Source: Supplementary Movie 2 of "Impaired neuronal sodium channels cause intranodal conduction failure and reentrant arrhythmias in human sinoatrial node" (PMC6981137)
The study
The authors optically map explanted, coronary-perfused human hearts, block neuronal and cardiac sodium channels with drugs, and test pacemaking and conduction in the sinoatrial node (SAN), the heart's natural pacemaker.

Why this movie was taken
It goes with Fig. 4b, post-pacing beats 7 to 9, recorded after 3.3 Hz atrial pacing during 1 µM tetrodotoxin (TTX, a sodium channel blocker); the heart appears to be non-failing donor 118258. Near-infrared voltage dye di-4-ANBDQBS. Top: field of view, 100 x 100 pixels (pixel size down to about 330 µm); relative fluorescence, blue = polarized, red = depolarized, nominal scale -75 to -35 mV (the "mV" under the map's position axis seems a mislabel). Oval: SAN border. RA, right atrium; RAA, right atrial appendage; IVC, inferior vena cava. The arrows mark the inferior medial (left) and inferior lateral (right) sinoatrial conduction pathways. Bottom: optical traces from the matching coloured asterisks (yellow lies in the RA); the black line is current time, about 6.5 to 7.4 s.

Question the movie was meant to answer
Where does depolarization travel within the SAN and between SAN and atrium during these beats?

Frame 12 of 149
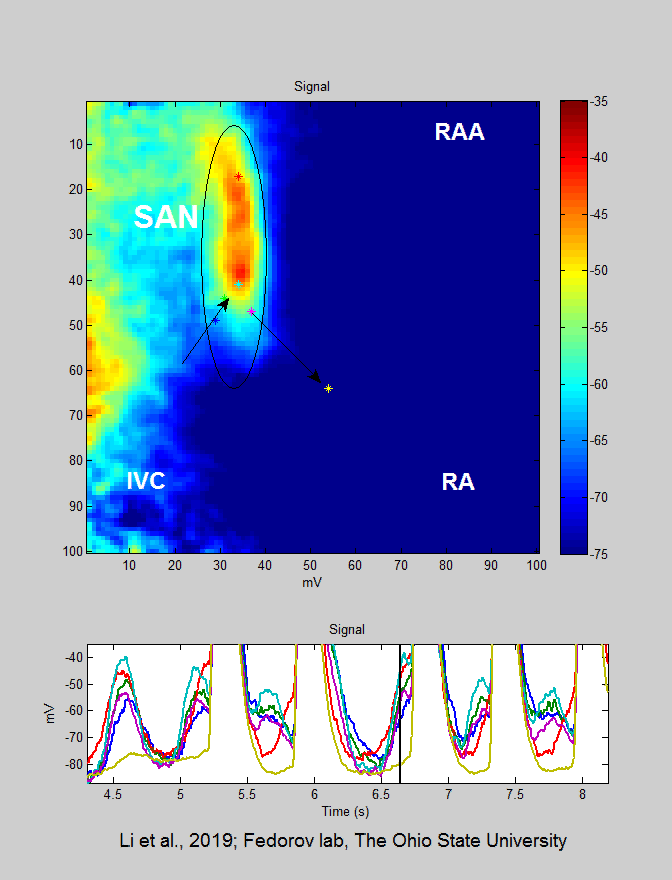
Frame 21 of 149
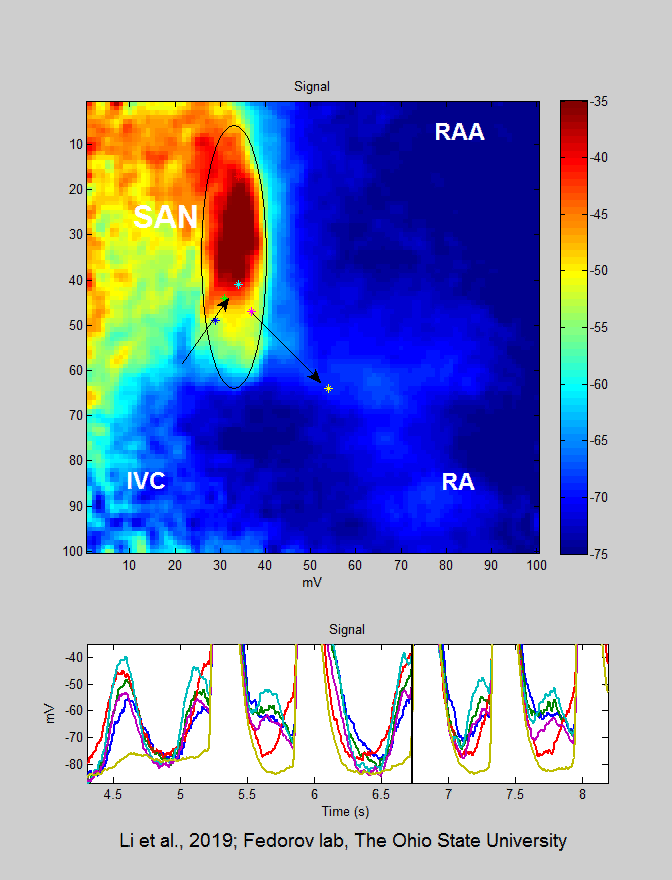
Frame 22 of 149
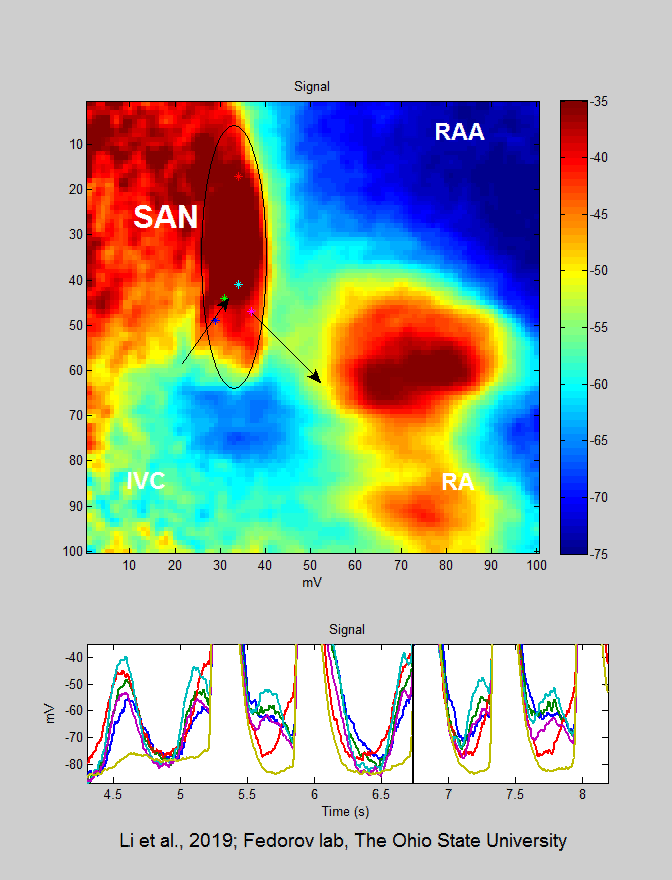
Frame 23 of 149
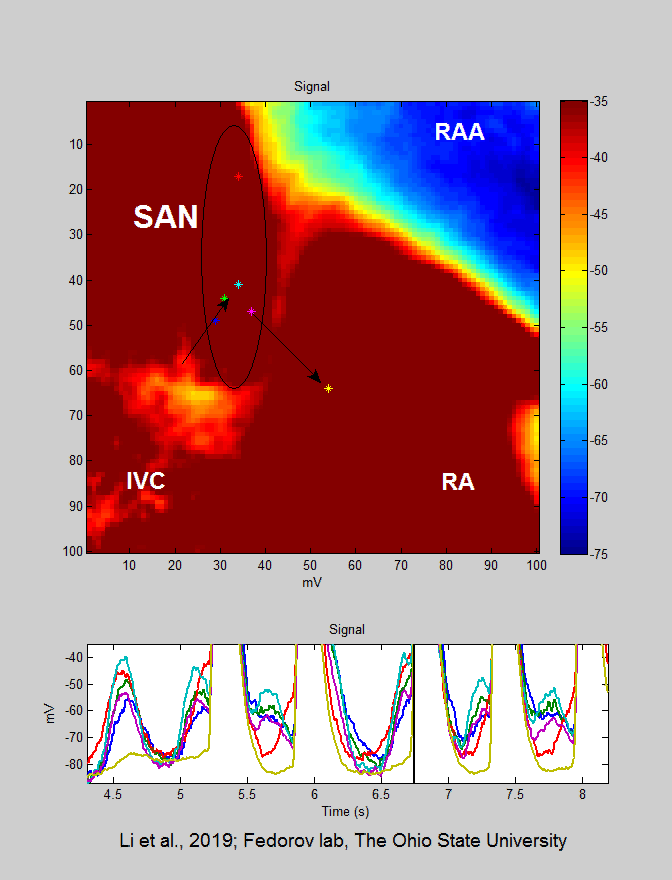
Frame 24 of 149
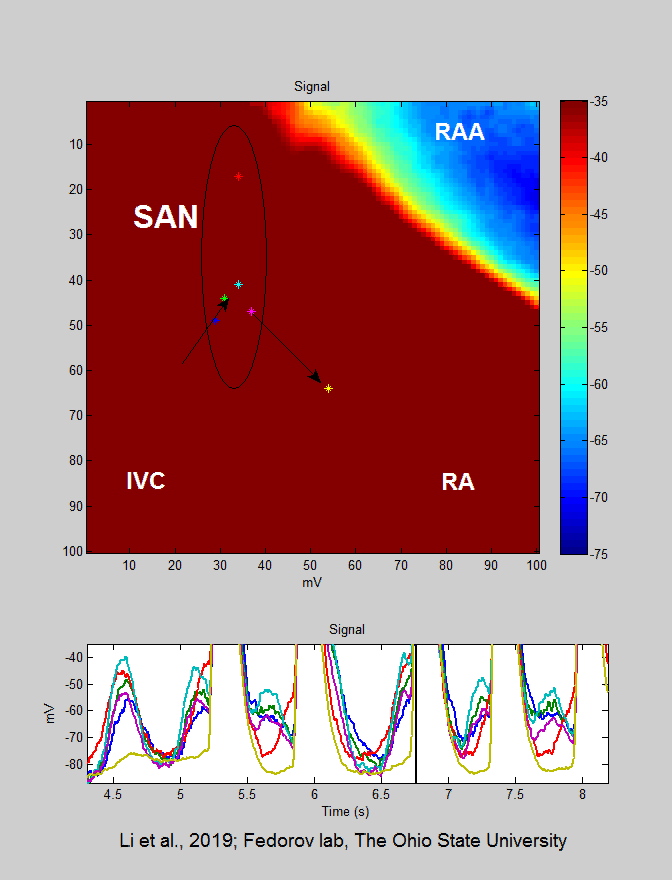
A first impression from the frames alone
The same mid-nodal focus ignites in the slow superior-led beat and in the early 'reentrant-like' beat. Seen: at frame 8, during the superior-led beat after the long (~870 ms) interval, a discrete second focus appears in the mid-node and overtakes the superior site by frame 12. At frames 61-69 the early (~590 ms) beat begins with a focus at almost the same place, within about a millimetre by eye. Inference: this looks like a fixed pacemaker cluster or surfacing point that is active in both beats. If so, its position beside the inferior medial pathway is weak evidence for a re-entrant return. The beat type may depend on whether the superior cluster fires first. Alternatively, a re-entrant wave could repeatedly surface at this anatomical point.

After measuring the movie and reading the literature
Same mid-node spot starts several TTX-altered beats
In one human heart's pacemaker node treated with a sodium channel blocker, a small mid-node spot lights up on its own in a slow beat and first in the next, early beat; the source paper already draws this as a central pacemaker that competes with an upper one.

What cannot be tested here: there is one heart, no movie without TTX, no raw data and no cut pathway. The cause of the focus is therefore inferred.

Sodium channel block slows conduction in this human sinus node enough for separate starting points to be seen. The first reader saw one mid-node focus in slow beat 7 and again at the start of early beat 8. The pixels support this. The site appears in 4 of 4 mapped beats (7, 8, 9 and, in Movie 1, beat 1), with positions agreeing to about 1.2 mm. In beat 7 it is separable from frame 3, before the stated frame 8.

Is it an independent pacemaker? Two foci are seen in only one beat, beat 7. There the tissue between them activates 11-15 ms later than the mid focus. The sites are so nearly simultaneous that conduction would need at least 42 cm/s, whereas the same 8 mm takes 123 and 228 ms in the next two beats. A conducted wave in beat 1 passes the spot in order, so optics alone do not create a false early site.

Several measurements weaken the reading. The gap is about one frame. The spot is the node's brightest point, which explains part of the 'overtaking'. Which site leads beat 7 depends on scaling, so 'superior-led' is uncertain. A weak, diffuse rise on the left precedes the focus in beat 7.

Beat 8 starts at the focus with no visible upstroke arriving from the medial pathway. One normalisation put the medial border first; timing each pixel against its own rise put the focus first. This favours central firing, though a deep route remains possible. Beat 9 is ambiguous: it rises first slightly below the focus, and the medial tissue stays partly depolarised.

The main reading is already published. Fig. 4b,c starts beats 1, 2, 3, 5, 7 and 8 at the mid-node dot and labels beat 7 'Competing pacemakers'. Fig. 2 puts the leading site in the centre of the same node at control. The legend of Movie 2 nevertheless says it shows two macro-reentrant beats, which sits uneasily with the figure's central start of beat 8.

What is left is small: a position overlay, a lag measurement, and the suggestion that beat 9 may also be central firing. The proposed rule, that beat type depends on the superior cluster firing first, is untested. The observation is sound and largely the authors' own.

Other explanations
1. Mid focus conducted from the superior site in beat 7, about 8%. It needs at least 42 cm/s, against 3.5-6.5 cm/s upward in beats 8-9 and about 13 cm/s downward in beat 1's return, and crosses a later-activating gap.
2. Optical hot spot, about 8% as sole cause. For: largest nodal signal. Against: the gap survives two normalisations, and a conducted wave gives no false early site there.
3. Re-entrant wave surfacing here in beat 8, about 15%. For: the movie legend calls it macro-re-entry; one normalisation put the medial border first; a deep route is invisible. Against: no inbound upstroke, and own-rise timing puts the focus first.
4. For beat 9, re-entry stays open. For: medial tissue is held near -60, and the first rise is at rows 41-42, moving up to 38. Against: the medial points show no measurable inbound upstroke.
Figures are for separate questions and need not sum to one.

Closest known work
PMC6981137 (opened; the source): the same beats, the same two sites, the same 'competing pacemakers' reading of beat 7 and a cyan origin for beat 8. Left as new: only the position overlay, the inter-site lag, and the remark that beat 9 starts within about 1.2 mm of the same site.
PMC7770336 (opened, passages): two competing pacemakers in rat and human right atrium, but near the two venae cavae and linked to fast and slow rates, without TTX.
PMC10760897 (opened, passages): human SAN model with a central leading site, shifts and re-entry under sodium current block; no competing foci found in the passages read.
PMC4325882 (opened, passages): review of pacemaker clusters, fibrosis and SAN re-entry, including Glukhov 2013, which itself was not found openly.

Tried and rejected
First decode used wrong map bounds; redone in a check. Scaling beats 8-9 by beat 1 amplitude put medial-border pixels first in beat 8; judged to be residual repolarisation because own-rise timing reversed it, but reported as contrary. Digitised lower-panel traces overlap and have an approximate scale; not used for timing. The bootstrap of beat 1's first pass was unstable; not relied on. Own-rise maps of beat 7 flagged a weak medial patch as earliest; region averages show a diffuse 10-12 unit rise across the left field, not a clear wave towards the focus.

